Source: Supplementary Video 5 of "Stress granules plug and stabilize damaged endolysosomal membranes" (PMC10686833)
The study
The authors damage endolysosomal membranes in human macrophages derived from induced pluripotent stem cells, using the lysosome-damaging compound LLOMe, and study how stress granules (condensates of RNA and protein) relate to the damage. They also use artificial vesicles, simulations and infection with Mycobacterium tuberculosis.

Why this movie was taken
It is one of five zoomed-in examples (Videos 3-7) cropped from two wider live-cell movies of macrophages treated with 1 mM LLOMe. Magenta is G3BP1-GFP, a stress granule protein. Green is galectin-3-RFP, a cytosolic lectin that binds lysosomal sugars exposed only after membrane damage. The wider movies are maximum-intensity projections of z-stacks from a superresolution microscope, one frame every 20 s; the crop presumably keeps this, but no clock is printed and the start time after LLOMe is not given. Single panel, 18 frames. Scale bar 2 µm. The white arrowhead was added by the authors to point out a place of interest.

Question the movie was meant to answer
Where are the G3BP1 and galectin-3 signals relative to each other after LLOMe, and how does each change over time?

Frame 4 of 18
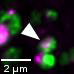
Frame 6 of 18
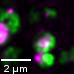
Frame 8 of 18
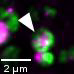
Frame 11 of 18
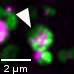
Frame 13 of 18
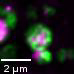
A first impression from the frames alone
Galectin-3 crosses a single endolysosome as a slow one-sided front lasting minutes. Seen: galectin-3 starts as a bar near the compact vesicle, becomes a cup, then a ring, then a full cover. After allowing for drift, the first-labelled side stays nearly fixed while the opposite and far sides advance by roughly 0.8 µm over at least three minutes (nominal 20 s steps). Established: a small protein diffusing freely through an open lumen this size would equilibrate in well under a second. Inference: something slows the lectin. Candidates are a binding-limited front with glycans trapping it near the entry point, a gel-like or multivesicular lumen, a tear that lengthens in steps, or a vesicle that is actually growing. If real, the front could be a readout of breach position and size.

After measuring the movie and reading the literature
Damage marker creeps across one vesicle for minutes
In one damaged vesicle of a human macrophage, a protein that marks membrane damage lit up one edge first and took almost four minutes to reach the far side, although the vesicle was already there at close to its final size; why it was slow is untested.

What could not be tested comes first. No membrane marker, lumen dye, lectin mutant or raw stack is available, so the cause of the slow spread is inference. What is seen is firm for one vesicle.

The crop is a frame-for-frame excerpt of Video 1, and Fig. 1a prints the same event. In Video 1 the early cytosolic galectin-3 haze shows a dark round hole at the site, 1.5-1.6 µm wide, 6-11 minutes before labelling. Corrected for drift, the later lit outline falls on it. The vesicle was there at close to its final size, so growth, fusion or rising into view is very unlikely for it.

Label starts at one rim. The near half plateaus by about frame 9 while the far half fills until about frame 17. The front moves 1.1 µm in 220 s, about 5 nm/s. Rolling does not fit, because the first side stays bright. G3BP1 starts at the same rim and moves with galectin-3 for two minutes, then stops near the middle, while galectin-3 goes half a micron further.

In the same cell, 9 of 12 other sizeable vesicles were one-sided at onset and took at least 100 s. Three of the eleven one-sided ones are borderline, one vesicle failed, and two filled quickly. Only five could be checked for a hole beforehand, and three had one. In Video 3, two of three vesicles spread from one side and one filled almost at once. One-sided onset is thus common in one cell, but a slow front in a vesicle of known prior size is measured once.

Free diffusion in an open lumen would be far faster, which is established physics, so something limits labelling. A general shortage of galectin-3 is weakened by a larger vesicle damaged later that filled in about 40 s. The limit more likely lies in this vesicle: throttled entry with capture, a structured lumen, or a tear that lengthens. The shape of the advance does not choose. A condensate throttle gets no support from rise times; the higher early galectin-3 in G3BP-knockout cells fits it but equally fits greater damage.

The nearest paper is the source. It shows the event and describes plug growth and mean galectin-3 intensity. The figures and passages opened do not give a front or its speed. Limited searches found no such measurement. What is new is modest: the front's rate and the vesicle's prior size, for one vesicle.

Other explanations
1. Breach that widens or membrane that opens progressively (about 35%). For: G3BP1 and GAL-3 edges move together for two minutes; Fig. 1j shows a local LAMP1 break. Against: G3BP1 stops while GAL-3 continues. Untested, no membrane marker.

2. Vesicle growing, fusing or rising into view (under 5% for the target). Against: matching hole for minutes beforehand. For other vesicles it is less secure: 2 of 5 testable ones showed no hole.

3. Rolling of a half-labelled vesicle (under 5%). Against: the far half rises from 1 to 158 while the near half holds its plateau.

4. Shortage of free GAL-3, or bleaching, as main cause (about 5-10%). For: local displayed cytosolic GAL-3 falls from 18 to about 0-1; total displayed signal falls to 0.34 by frame 23. Against: a larger vesicle (R 1.19 µm) damaged later, frames 37-39, fills in about 40 s in the same cell; rise time is unrelated to onset (rho -0.002, p 0.99). That is one vesicle plus a null correlation.

5. GAL-3 dissolving in a growing condensate (about 3%). Against: GAL-3 runs about 0.5 µm beyond the G3BP1 edge.

6. Display effect on weak uniform label (about 5%). Against: near/far ratio is above 8 at frames 3-5. Clipped black prevents exclusion.

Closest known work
Nearest is the source, PMC10686833 (opened): same event printed, polarised G3BP1 plug and its growth described. Left as new: the GAL-3 front's position and rate in one vesicle, and that this vesicle was there beforehand at near-final size.
PMC12217163 (opened, passages only): new galectin-9 recruitment to single damaged endosomes, measured as intensity; no front across a vesicle in the passages read.
PMC7416114 (opened, passages only): sphingomyelin exposure precedes galectin-8 on bacterial vacuoles; staged damage, no within-vesicle galectin front in the passages read.
PMC10844605 (not opened): membrane removal in Shigella vacuolar escape, possibly related to progressive opening.
PMC12871838 (not opened): LLOMe amyloid mechanically ruptures lysosomes, a possible basis for local tears.

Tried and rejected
Went against the reading: 1 of 12 vesicles not one-sided, 3 borderline, 2 one-sided but fast, 2 of 5 testable without a prior hole; 1 of 3 in Video 3 fills almost at once; no clear front in Video 8; no correlation of rise time with G3BP1 or with vesicle radius (rho -0.13, p 0.56); advance law undecided. Rise time uses a fixed brightness level, so general brightening lengthens it.
Technical: registration at wrong scales failed, solved in a check. Front fits spoiled by the arrowhead were replaced by clean frames. Hole diameters after frame 17 merged with a neighbouring hole and were dropped. Affine drift failed, local medians used. Object 11 of the survey is the target merged with its neighbour and was excluded from a check. Without drift correction, prior holes of four vesicles matched clearly for only one. Video 3 frame 14 area is a merged object.

